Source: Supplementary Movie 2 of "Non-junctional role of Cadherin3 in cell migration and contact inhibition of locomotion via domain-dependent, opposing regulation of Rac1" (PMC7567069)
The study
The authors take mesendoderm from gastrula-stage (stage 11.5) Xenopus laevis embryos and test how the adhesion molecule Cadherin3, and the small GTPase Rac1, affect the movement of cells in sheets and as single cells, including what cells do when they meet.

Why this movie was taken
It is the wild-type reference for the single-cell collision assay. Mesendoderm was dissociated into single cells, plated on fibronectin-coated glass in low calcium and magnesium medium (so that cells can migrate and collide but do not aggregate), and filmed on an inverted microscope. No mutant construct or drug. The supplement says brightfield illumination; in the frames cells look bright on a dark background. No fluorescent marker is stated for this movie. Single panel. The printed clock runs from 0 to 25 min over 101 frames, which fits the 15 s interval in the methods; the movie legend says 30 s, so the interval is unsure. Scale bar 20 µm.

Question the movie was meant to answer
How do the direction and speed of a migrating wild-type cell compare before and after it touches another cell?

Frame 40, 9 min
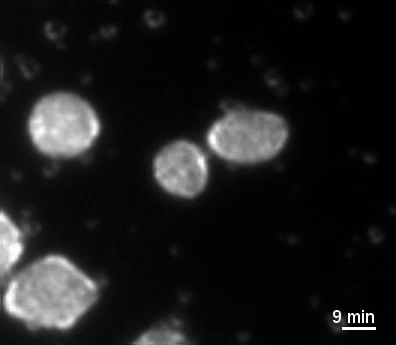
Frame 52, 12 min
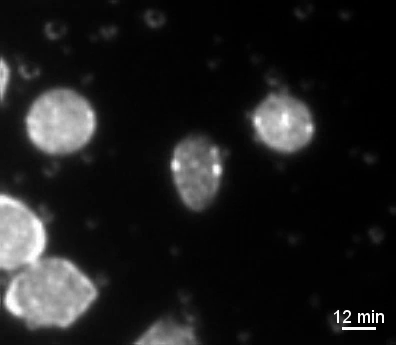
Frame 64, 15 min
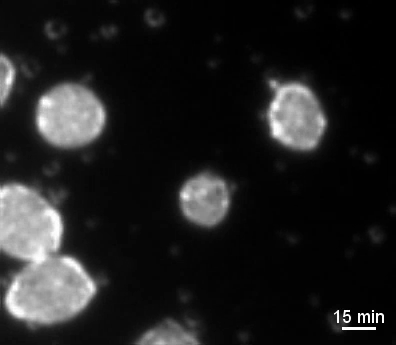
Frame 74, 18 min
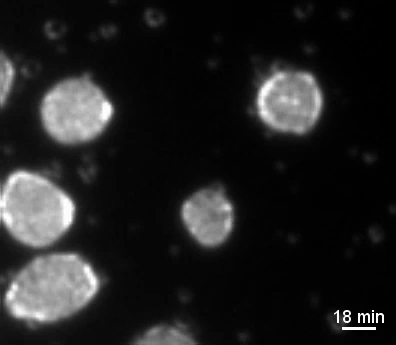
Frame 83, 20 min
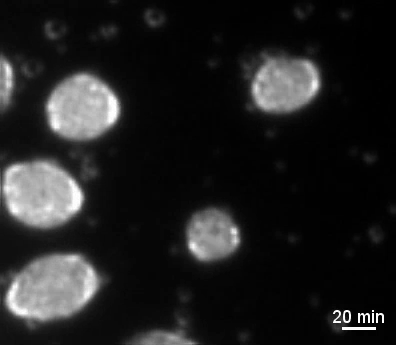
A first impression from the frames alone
A faint cluster of specks travels ahead of the newcomer without touching its bright body, suggesting an unseen lamella. Seen: most specks stay fixed on the glass, but a faint lobed cluster next to the newcomer's front moves with it. It is displaced until about frame 74, roughly holds until about frame 83 while the body edge approaches, then moves on again to the end. During much of this it sits several µm beyond the bright edge. It seems to change from one lump to about three lobes, as if other specks were added. Inference: a thin, yolk-free lamella invisible in this illumination may push or carry the material. The visible outline would then be the yolk-filled body rather than the true cell edge, which would shift every contact time and gap in the collision assay. The notes treat specks as debris and do not describe this movement. Alternatives are a tether, a dragged sheet of matrix, or fluid pushed ahead of the body.

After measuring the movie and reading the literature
Debris clump moves ahead of a crawling cell
One clump of debris on the glass is carried about 50 µm alongside and then clear ahead of the bright body of one crawling frog embryo cell, which fits an unseen thin cell margin, but no such margin was detected and most other debris in the path of cells stayed still until a cell was close.

Frog mesendoderm cells are packed with yolk and crawl with thin lamellipodia. Here they look like bright bodies among small specks, and one clump of specks travels with a cell that enters from the left.

What is seen, for one clump beside one cell: the clump is real and continuous. It sits on the newcomer's flank from about frame 25 and moves about 55 µm between frames 45 and 101. Until frame 65 it touches the body or its halo, so the first reader's 'without touching' starts at frame 66. From then its near side is 5-12 µm beyond the nearest bright edge, whichever of three thresholds is used. It runs ahead, nearly holds while the body closes up, jumps about 10 µm around frames 91-93, and is approached again. Fixed debris and two other cells show no matching jump. Extra lobes are partly fixed bystanders, one gathered and one shed.

What is untested: the cause. A membrane label or beads would be needed. A search for faint signal between body and clump found none, though without a control to show it could.

The wider claim does poorly. Of 16 specks that began still and were then approached by a bright body, 6 moved more than 3 µm before the body was within 7 µm, against 0 of 10 far specks (p = 0.05-0.06). By eye only 3 of the 6, clump included, are clear; 10 of 16 stayed. Both other clear specks first shifted downward, one of them toward the newcomer, so forward pushing is not a rule. Movie 6 gives one credible weak case; Movies 5 and 4 give none convincing.

A thin lamella remains the best reading for this clump, about 60%. Movie 7's probe shows front protrusions roughly 10 µm beyond the body in the same cell type, and the advance-hold-catch-up rhythm fits protrusion followed by body movement. Against it, particles bound on lamellipodia usually go rearward, and the jump looks as much like the release of a tether. The upper cell may have pulled.

All five main figures and Figure S2 were viewed. The paper reports lamellipodia but, in what was read, neither the debris nor an offset; Figure 1E crops this region out. What is left as new is one displaced clump: a small caution that visible contact might lag true contact, not measured for any collision.

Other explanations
Neighbour's lamella (upper round cell), about 17%. For: its gap to the clump falls from 25 to 16 µm over f66-75 as the clump climbs, and its region changes most at f91-93, though that region includes part of the newcomer. Against: the clump rode the newcomer in f25-65, and the gap to the upper cell later grows to 29 µm.
Tether, retraction fibre or matrix strand, about 17%. For: the sudden jump coincides with shedding of the upper lobe; two other specks shift first downward, one of them toward the newcomer, as if pulled. Against: neighbouring specks stay fixed, so not a broad sheet.
Loose debris or fluid pushed by the body, about 4%. Against: the clump outruns the body and holds while it approaches; 0 of 10 far specks drift.
Successive fixed specks revealed, under 2%: true for added lobes, refuted for the main lump.
Drift, splice or dropped frame: refuted for the jump.

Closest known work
Nearest, opened: PMC7567069 (source). Same: these cells extend lamellipodia ahead of the body on fibronectin. Left as new: only that one debris clump is displaced 5-12 µm beyond the brightfield outline in this movie.
PMC5299216 (opened, passages): protrusion then body advance, and small objects on lamellipodia carried toward the nucleus; differs in direction (here forward) and cell (3T3 fibroblast).
PMC11360141 (opened, passages): model of Xenopus mesendoderm with lamellipodial links ahead of leader cells; no debris.
PMC3877381 (opened, passages): Xenopus neural crest, protrusions collapse on contact, so protrusion-first contact is known; no debris.
PMC5799360, PMC5988567 (abstracts only): lamellipodia in leading Xenopus mesoderm cells; matrix adhesions lost at crest collisions.
No paper found on debris marking an unseen lamella in this assay.

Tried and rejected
Drift, splice or dropped frame as cause of the jump. Swapping of fixed specks: explains added lobes only. Faint veil between body and clump: not found, no positive control. A general rule that specks move ahead of bodies: not supported, 10 of 16 stayed; borderline near-far contrast. An earlier per-window census (3-5% of 90-s windows with >3 µm movement at 6-16 µm, 0.1% beyond 30 µm) used overlapping windows from few tracks with some link errors, so I no longer rest the case on it. Newcomer centroids before about f75 were merged with the lower cell. First-pass remote movers included faint-speck errors.

